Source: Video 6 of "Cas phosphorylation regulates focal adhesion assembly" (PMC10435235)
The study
The authors tag adhesion proteins with fluorescent proteins in cultured human cells, film them on matrix-coated glass, and test what the adaptor protein Cas (p130Cas/BCAR1) and its signalling partners do in focal adhesions, the integrin-based contacts between cell and matrix.

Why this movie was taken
It is part of the Cas knockdown experiments. Two panels: left (siCtrl), cells treated with control siRNA; right (siCas), cells treated with siRNA against Cas. The cells carry mScarlet-tagged endogenous Cas and express YFP-vinculin; only vinculin, a focal adhesion protein, is shown. The caption does not name the cell line; the matching text and figures indicate MCF10A human mammary epithelial cells. Cells were filmed about 24 h after plating on collagen, by TIRF microscopy (signal near the glass) according to the methods. The display appears inverted, so darker means more YFP-vinculin. Frames are 20 s apart; no clock is printed. Scale bar 10 µm. Streaks at the panel edges are probably from drift correction.

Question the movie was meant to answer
Do vinculin-marked adhesions and the cell edge behave differently over time with and without Cas siRNA, and if so, how?

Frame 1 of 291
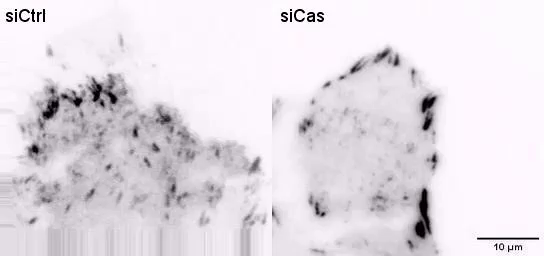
Epithelial cells hold collagen through integrins, whose cytoplasmic tails bind talin. When actomyosin pulls on talin, it unfolds and exposes sites for vinculin, which binds actin and strengthens the link. Some vinculin also joins talin in nascent adhesions before appreciable load (PMC8009661), so YFP-vinculin marks integrin adhesions, and its later accumulation, rather than its mere presence, suggests maturation under force. Cas sits in the same adhesions without being a main load-bearing link. In other work, Src-family kinases phosphorylate it, and it then recruits Crk and DOCK180 to activate Rac, which drives branched actin and lamellipodial protrusion. The movie asks whether losing Cas changes how adhesions form, mature and turn over, and how the edge moves.

The control cell has adhesions of many sizes, with a dense cluster just behind its upper margin and short plaques scattered far inward under the cell body. Its ragged, lobed edge has faint vinculin-poor rims ahead of some adhesions, probably thin lamellipodia. The Cas-depleted cell keeps its strongest vinculin in large plaques along the periphery, several of them elongated along the edge, with only small, weak spots centrally. Its margin runs fairly straight between these anchors, as expected if contractile actin bundles span them, though actin is not shown. One frame cannot establish turnover or protrusion, and cells vary, so these differences are only a starting point.

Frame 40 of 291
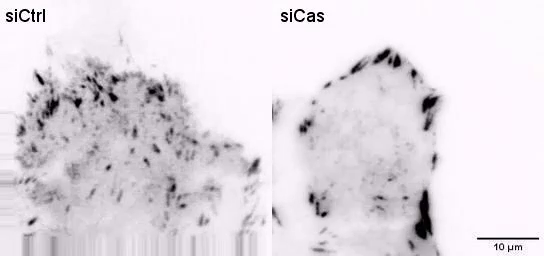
The control cell pushes its free margin outward and builds adhesions under the new ground. Each acquired image is repeated about four times in the file, so this interval spans only about 3 minutes at 20 s per image. The notch between its upper cluster and the neighbouring lobe fills, carrying that stretch of edge forward roughly 5 µm, while the upper cluster's own margin also advances by up to 3 µm. Fine, diffuse vinculin appears in the notch first, and discrete plaques then condense behind the margin. That order and speed fit a Rac-driven lamellipodium laying down nascent adhesions, some of which recruit more vinculin as actomyosin pulls on them, though neither Rac nor force is shown. Several older plaques beneath the body stay in place as the edge advances, so they remain anchored to collagen and lie progressively farther behind it.

The Cas-depleted cell keeps nearly the same outline and peripheral anchors. The cluster facing its neighbour strengthens modestly, and a row of faint new spots appears low on that side. Its adhesions are therefore not frozen, but remodelling produces no clear advance, consistent with weakened Cas–Crk–Rac signalling.

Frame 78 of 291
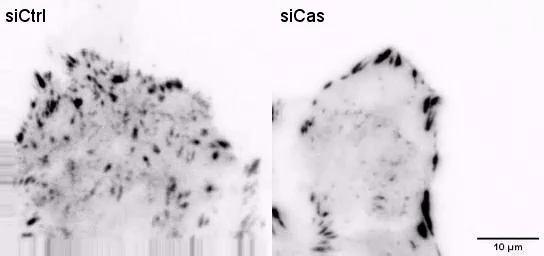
The control cell shifts its protrusion onto its outer flank, where the free edge moves out about 3 µm in roughly 3 minutes. Fine vinculin fills the advancing rim, while plaques at the neighbouring upper margin grow into a dense row, consistent with nascent adhesions maturing under actomyosin pull. The older upper cluster also extends a small speckled lobe of about 1 µm, whose specks sharpen into discrete plaques by the end. Farther along, the thin strip reaching toward the outermost plaque withdraws as the adhesions near its new tip intensify, so advance and retraction coexist in one cell. Several interior plaques hold position throughout, showing that edge movement need not dislodge mature anchors.

The Cas-depleted cell again keeps its outline and main peripheral anchors. Its two large low plaques slim slightly. On the opposite lower side, the row of small spots keeps strengthening and its members begin to elongate, possibly where a neighbour abuts. New adhesions therefore form without edge advance, which fits weak Rac-driven protrusion, although Rac is unmeasured.

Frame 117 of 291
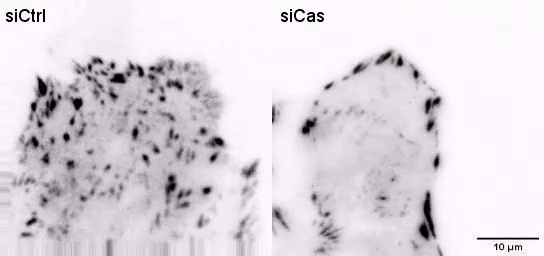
The control cell launches a new broad protrusion past the dense plaque row that had formed at its upper margin. A vinculin-poor to finely speckled rim emerges first, then fans out by about 4 µm over roughly 3 minutes, carrying short radial streaks of vinculin by the end. This suggests that branched actin is pushing the membrane while new adhesions capture collagen beneath it and begin aligning with the pull of actin flow. The plaque row stays in place as the edge passes over it, then weakens and breaks up, so formerly marginal anchors probably lose load or disassemble once behind the front. Meanwhile the margin at the older upper cluster draws back by up to 1.6 µm, so the cell retracts one sector while extending another. Deeper plaques differ: some fade while others persist.

The Cas-depleted cell still gains no ground. Its largest low plaque slims, an upper flank cluster shrinks, and the opposite corner cluster strengthens modestly. The lower row facing the neighbour develops into a fan of thin streaks. Anchors are thus remodelled along a nearly fixed outline, consistent with weak protrusive signalling rather than halted adhesion turnover.

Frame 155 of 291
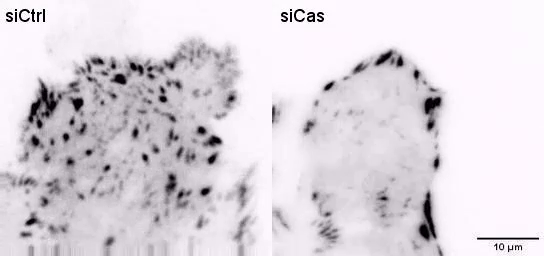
The control cell extends its upper-flank protrusion by up to about 5 µm in roughly 3 minutes, as two small lobes push out and fuse into one rounded front. The radial vinculin streaks from the previous interval mostly disappear as the front passes, leaving an adhesion-poor zone behind a finely speckled rim. Most nascent adhesions therefore turn over, probably because they never gain enough load. At the lobe's lower corner, however, faint vinculin condenses late into a strong plaque, probably where actomyosin tension concentrates. Just below, dense flank plaques strengthen without moving, and the edge there stays put, so protrusion is local. The outer strip's plaque fades into weaker streaks.

The Cas-depleted cell keeps nearly the same outline, yet some anchors change gradually. The plaque between the neighbour-facing cluster and the apex enlarges, the free-side corner cluster thickens slightly, and small spots above the neighbour-facing fan weaken. The cluster beside the neighbour dims in the last image together with its surroundings, so that drop is probably uneven TIRF light. Slow remodelling without clear advance is consistent with weak protrusive signalling, although one cell per condition cannot establish that Cas loss is the cause.

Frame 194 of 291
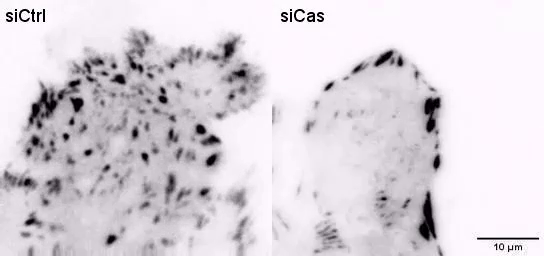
The control cell now protrudes at two separate places on its free margin. A new lobe breaks through the dense upper plaque row, starting as a small, faintly speckled bud within the first minute and rising about 4 µm before it stalls, while the outer lobe advances roughly 4 µm farther, at about 1.4 µm per minute. Vinculin is fine and diffuse in both rims at first, then condenses into darker clusters in the outer lobe, consistent with clutch-like engagement of flowing actin. The strong plaque noted at that lobe's lower corner weakens as the edge passes, so it was not a lasting anchor. The flank plaques just below remain, and the edge there stays put.

The Cas-depleted cell still makes no clear advance. Its plaques now brighten and dim within tens of seconds together with the local background, so uneven TIRF signal or membrane lifting may explain this better than coordinated disassembly. A faint spindle-shaped adhesion becomes visible in the gap beside the neighbour; its owner is unclear. Small spots above the neighbour-facing fan keep fading. Peripheral anchoring without sustained protrusion continues to fit weak Cas–Crk–Rac signalling.

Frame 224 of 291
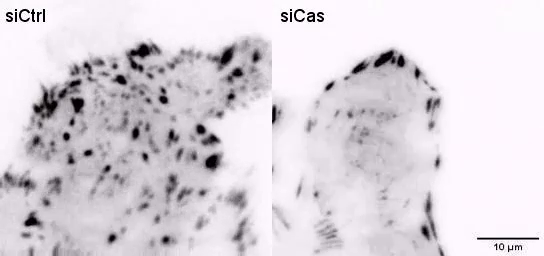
The control cell now converts one protrusion into firm anchorage while the other keeps advancing. The bud that broke through the upper plaque row pulls back about 2 µm over roughly 2 minutes as its fine vinculin specks compact into one dense cluster, probably because actomyosin pull overtakes actin-driven extension and loads those adhesions. The outer lobe pushes on past the edge of the view, and behind its front diffuse vinculin resolves into discrete plaques, with one large plaque strengthening at its upper base. The flank plaques below stay in place.

The Cas-depleted cell keeps its outline and anchor positions. Its free-side plaques fade and recover together with the local background, often opposite to the neighbour-facing side, too fast and coordinated for adhesion turnover; uneven TIRF illumination is likelier. The streaks low in its interior weaken more steadily, suggesting some real turnover. The spindle-shaped adhesion beside the neighbour strengthens through these fluctuations, so it is probably a genuine assembly, though perhaps the neighbour's. The stationary edge remains the firmer evidence for weak protrusion.

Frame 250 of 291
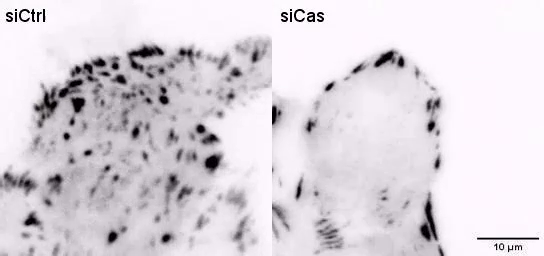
The control cell consolidates its upper margin instead of advancing it. The cluster left by the retracted bud spreads sideways over about 2 minutes into a row of short plaques, and neighbouring spots along the margin sharpen and strengthen, as expected if actomyosin pull is loading nascent adhesions. The large plaque at the outer lobe's upper base steadily weakens, so its earlier strengthening did not make it a lasting anchor. On the opposite flank, marginal speckles fade and the edge draws back about 1 µm, while the flank plaques below the outer lobe hold.

The Cas-depleted cell keeps its outline and most peripheral anchors. The clearest change lies in the narrow gap beside its neighbour, where the spindle-shaped adhesion grows to roughly three times its earlier area. It sits just outside the cell's visible margin, so the neighbour probably owns it. Upper interior spots nearly vanish and a plaque below the apex thins, but the background falls with both, leaving membrane lifting or TIRF unevenness possible. The streak ladder facing the neighbour fades and returns in the same pattern, which also points to light rather than turnover.

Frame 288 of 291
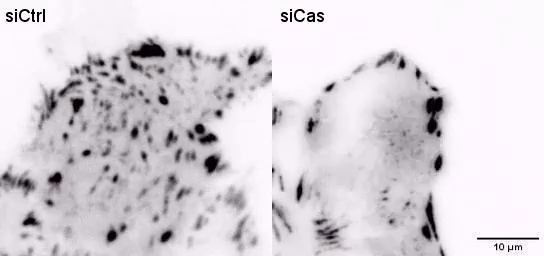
The control cell concentrates its upper-margin adhesion rather than advancing there. Over about 3 minutes the row of short plaques compacts into one dense plaque while a thin, spiky vinculin-poor fringe about 1 µm deep shows ahead of it, as expected if actomyosin reinforces that anchor while limited protrusion continues in front. On the flank opposite the outer lobe, thicker plaques thin into fine radial streaks, suggesting local turnover. At the outer lobe, the faint rim at its upper edge withdraws by up to 1.6 µm as the plaque behind it condenses. Many deeper plaques hold position.

The Cas-depleted cell keeps its outline and anchor sites. A diffuse vinculin patch appears to travel around its body within 2 minutes; interior specks emerge wherever it lies, and nearby plaques strengthen with it. One free-side plaque nearly disappears, then returns in place. Uneven TIRF illumination, or membrane moving toward and away from the glass, explains this better than adhesion cycling. The spindle beside the neighbour stays strong throughout. The immobile edge still fits weak protrusive signalling.

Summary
Integrins grip collagen, talin and vinculin join them, and pull from actomyosin favours further vinculin accumulation, so YFP marks adhesions and its build-up suggests maturation. Each acquired image repeats about four times in the file, so the movie spans roughly 22 min at 20 s per image. The control cell repeatedly pushes its edge outward, at up to about 1–2 µm/min, and rebuilds adhesions beneath it. It fills its upper notch by 3 min, advances the outer flank by 6 min, and sends a broad lobe past its upper plaque row by 9–12 min. By 15 min it protrudes at two sites. The upper bud then retracts by 17 min and compacts into one dense plaque by 22 min, while the outer lobe leaves the view. Other stretches of its margin draw back 1–2 µm. Most fine adhesions at the front vanish, a few strengthen, and several deep plaques barely move, as expected if load helps decide which nascent adhesions survive.

The Cas-siRNA cell keeps nearly the same outline and peripheral anchors throughout. Rapid intensity swings in the second half follow the local background and reverse in place, so they say little about turnover. Slower changes are more credible: streaks build up near the neighbour, the large low plaques slim, and a plaque near the apex enlarges.

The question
The movie answers partly. The edges clearly differ: the control cell advances and retracts locally by several micrometres (frames 1, 78, 155, 224), whereas the Cas-siRNA cell's free margin shifts about 1 µm or less and its neighbour-facing side slips inward by at most about 2 µm. Adhesions differ too: control adhesions form, disappear or mature across the margin and interior, while Cas-siRNA plaques persist mainly along the periphery and remodel slowly. Reduced Cas–Crk–Rac signalling could explain this, but neither Rac activity nor remaining Cas is shown. In Cas-null fibroblasts, restoring Cas speeds protrusion and adhesion turnover (PMC2956669), yet Cas knockdown alone left vinculin-adhesion rates near control in MCF10A cells migrating into a wound (PMC5092051). Fluctuating light prevents a fair comparison of adhesion lifetimes here. One cell per condition, with different shapes and a close neighbour beside the Cas-siRNA cell, cannot establish that Cas loss is the cause.

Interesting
1. Some deep control plaques hold position from frame 1 or 78 to 288 while marginal adhesions turn over within minutes. Mature adhesions may simply disassemble more slowly than this movie lasts, or form a distinct class. I am confident of their persistence but not of the explanation. Longer imaging, FRAP of vinculin, zyxin or tensin labelling, and brief myosin inhibition would test it.

2. The control bud rises about 4 µm in 2 min, stalls, and ends as one dense plaque (frames 160–288). Myosin contraction may convert a failed protrusion into an anchor. Confidence in the sequence is high, in the mechanism moderate. Imaging actin and myosin with traction force microscopy, then blocking ROCK, would test whether load precedes compaction.

3. Beside the Cas-siRNA cell's neighbour, a ladder of parallel streaks builds from about frame 40, and a spindle-shaped adhesion grows from nearly nothing between about frames 164 and 260. It is unclear which cell owns them. They could be matrix adhesions aligned by border tension, or for the ladder vinculin at cadherin contacts, which also recruit it under tension (PMC3215179). The growth is clear; confidence in identity is low. Paxillin, E-cadherin and membrane labels in mixed cultures, compared with isolated cells and Cas rescue, would separate contact effects from Cas loss.

